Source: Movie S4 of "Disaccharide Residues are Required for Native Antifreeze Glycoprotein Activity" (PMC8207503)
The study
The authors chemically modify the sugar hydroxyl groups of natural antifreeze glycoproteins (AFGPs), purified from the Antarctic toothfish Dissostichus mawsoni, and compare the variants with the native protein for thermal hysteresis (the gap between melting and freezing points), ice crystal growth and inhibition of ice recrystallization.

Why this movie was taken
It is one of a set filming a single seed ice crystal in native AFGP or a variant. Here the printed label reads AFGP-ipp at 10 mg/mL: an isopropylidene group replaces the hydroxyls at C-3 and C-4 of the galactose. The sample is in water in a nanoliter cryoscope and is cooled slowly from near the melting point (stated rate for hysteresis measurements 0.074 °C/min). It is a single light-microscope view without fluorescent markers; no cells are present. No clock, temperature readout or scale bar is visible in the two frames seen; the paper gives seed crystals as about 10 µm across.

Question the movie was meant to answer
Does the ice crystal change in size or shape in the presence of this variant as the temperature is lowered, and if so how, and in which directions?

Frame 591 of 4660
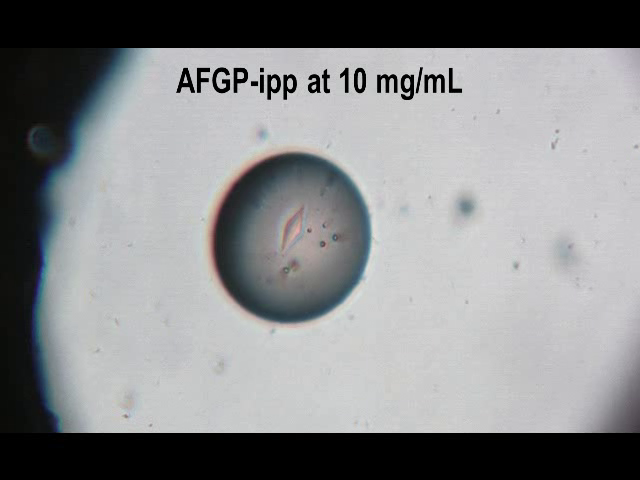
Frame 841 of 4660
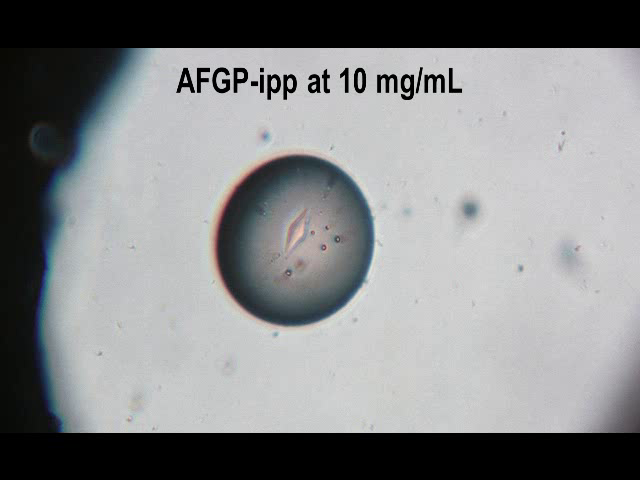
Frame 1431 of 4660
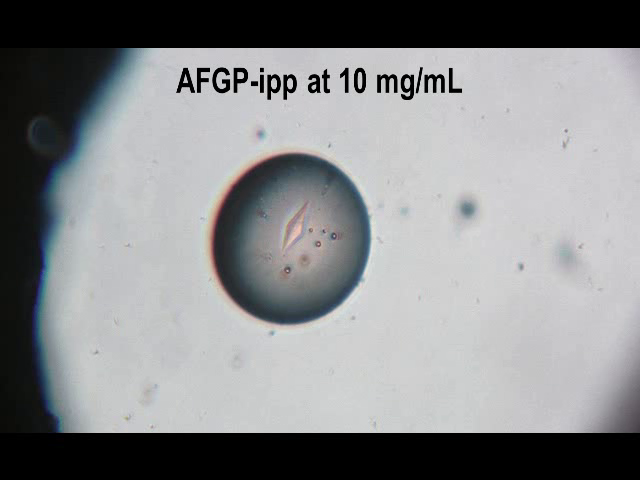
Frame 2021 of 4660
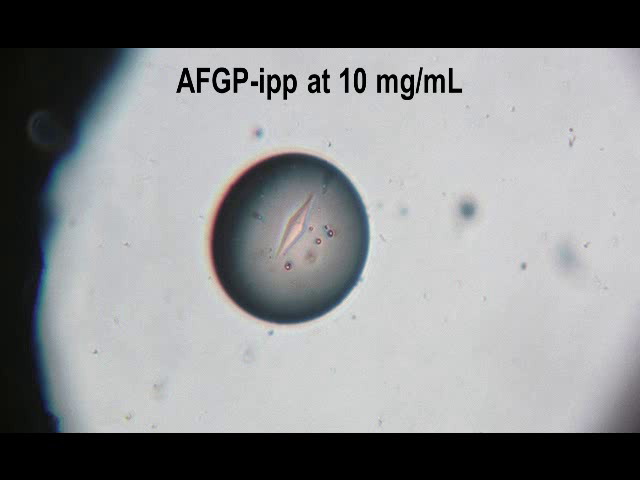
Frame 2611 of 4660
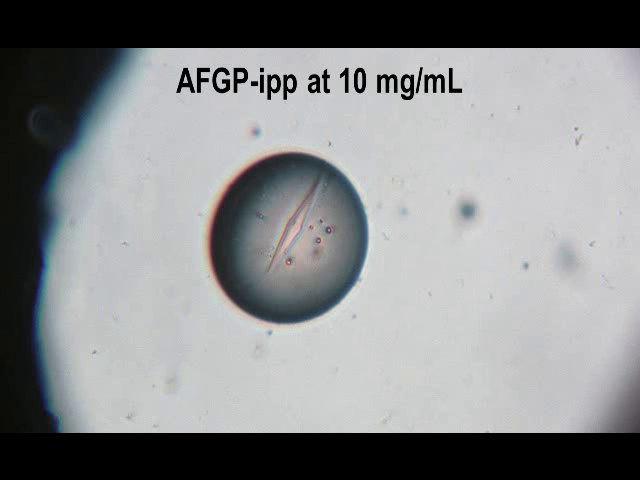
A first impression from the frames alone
The sudden advances may fall on a regular beat of about 256 frames. Seen (approximate frames from the earlier notes): slips near 1290, 1790, 2060, 2560, 2795 and 3340, so the gaps are about 500, 270, 500, 235 and 545 frames. These are close to 2, 1, 2, 1 and 2 units of about 256 frames. The start of the second growth spurt (about 270) and the onset of waist widening (about 3580) also lie near the same grid. Random escape of ice between bound AFGP-ipp molecules should give irregular gaps. Inference: the releases may be triggered by small discrete temperature steps of the cooling stage, so each slip would mark a step that exceeds the local pinning limit, and a missed beat a step that was held. If so, 'stop-and-go' would mix instrument timing with pinning. Caution: there are few events, the period was fitted afterwards, the spire thickening near 2935 does not fit, and a periodic video keyframe could also make motion look abrupt.

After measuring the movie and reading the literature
Ice tip jumps are real; the beat is not
An ice crystal held by a weakened fish antifreeze does lengthen in sudden jumps, but once all 11 detected jumps are counted instead of 6 chosen by eye there is no regular beat; what triggers the jumps cannot be told without a temperature record.

No temperature record or smooth-cooling repeat exists for this movie, so the cause of the jumps cannot be tested. What can be tested is whether they keep a beat.

An ice seed in 10 mg/mL AFGP-ipp becomes a sharp bipyramid whose tips lengthen to the droplet edge. The first reader proposed that sudden advances fall on a beat of about 256 frames, set perhaps by the cooling stage.

The advances are real: 6 of 6 listed times show one, and the kymograph along the long axis is a staircase. The evidence for 3345 is weakest. Eight of 11 detected jumps occur in steady view; 2065, 2297 and the supposed onsets at 270 and 3580 sit in or beside disturbed view or focus. Jumps show no phase preference on the presumed 100-frame keyframe grid (p=0.30), although 5 of 12 lie within 12 frames of it.

The beat is not supported. The six chosen times look periodic (p about 0.02), and the eight more so (p about 0.001), but 5 of 11 blindly detected jumps were left out. Adding only the event near 2935, which the reader had set aside, raises p above 0.5. None of four blind lists has a period (searched p 0.54-0.97); at 256 itself p is 0.04-0.24, and 0.71 for the eight steady-view jumps. With many off-beat events the test would find a planted beat only 60% of the time, so a faint one is not excluded.

A trigger shared by the whole droplet is not excluded either. Of 8 jumps seen while both tips were clear of the rim, 2 (1297, 1793) are clearly one-ended, 2 probably so, and 4 partly shared. Tip activity is positively correlated over frames 1030-2600 (r=0.26, above every circular shift), though not over 1030-1900. In the AFGP-car movie 2 of 3 upper jumps coincide with lower ones. Shared cooling with local release fits this, as does an irregular instrument step; local pinning by adsorbed AFGP-ipp is inferred.

The source paper's supplement already says the car and ipp crystals grow in 'fits and starts' whereas AFGP-8 'steadily grew'. Its Figure 4, abstract graphic and Figure S12 plot no growth curves. The nearest outside work reports truly periodic basal-face growth with AFGP in microgravity. What is left here is a table of jump times in one crystal and the absence of a detectable beat: ordinary stop-and-go growth, of low interest.

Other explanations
1. Irregular or partly effective cooling steps, a trigger common to both tips (about 20%). For: correlated tips (r=0.26), 4 of 8 rim-free jumps partly shared, AFGP-car tips jump together at 289 and 562. Against: no regular beat; 1297 and 1793 at one end only. A step that exceeds the limit at one tip only would also give this, so it is not excluded. Smooth image drift (residual 0.02-0.07 px) is weak evidence because drift need not follow temperature.
2. Intrinsic growth oscillation from adsorption (about 8%): gaps irregular.
3. Keyframe coding (about 4%): phase test p=0.30; but 5 of 12 midpoints lie 8-12 frames from the presumed grid; particles move continuously through jumps.
4. Refocusing/handling (about 3% for the series): relevant to 2065, 2297 and the 270 and 3580 'onsets'; 8 of 11 jumps are in steady view (1297, 1593, 1793, 1929, 2481, 2561, 2793, 2929).

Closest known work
PMC8207503 (opened in part): same movie, already 'fits and starts'. What is left as new is only jump times and the absence of a detectable beat.
PMC5338005 (opened in part): nearest outside work; periodic growth (about 11 s) of basal faces in 0.07 mg/mL AFGP in microgravity. Same protein family; differs in face, supercooling, and in being truly periodic.
PMC11190243 (opened in part): impurity-pinning model with growth/no-growth bistability and oscillation; minerals mainly.
PMC4233703 (opened in part): time dependence of hysteresis; no tip jumps in passages read.
PMC7175324, PMC3481565: seen in search only, not opened.

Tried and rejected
Whole-frame difference as jump detector (noise-dominated). Broad-strip detector, whose control strip caught drifting particles; replaced by tip-contrast detector with 0 control detections. Threshold tip tracking confused by debris. Keyframe locking, suspected from five jumps near multiples of 100; phase test p=0.30. My earlier claim that the tips escape 'largely independently' is withdrawn: r=0.26 over 1030-2600 exceeds every circular shift, and 2793 cannot be used as a one-ended event because the upper tip was already at the rim.

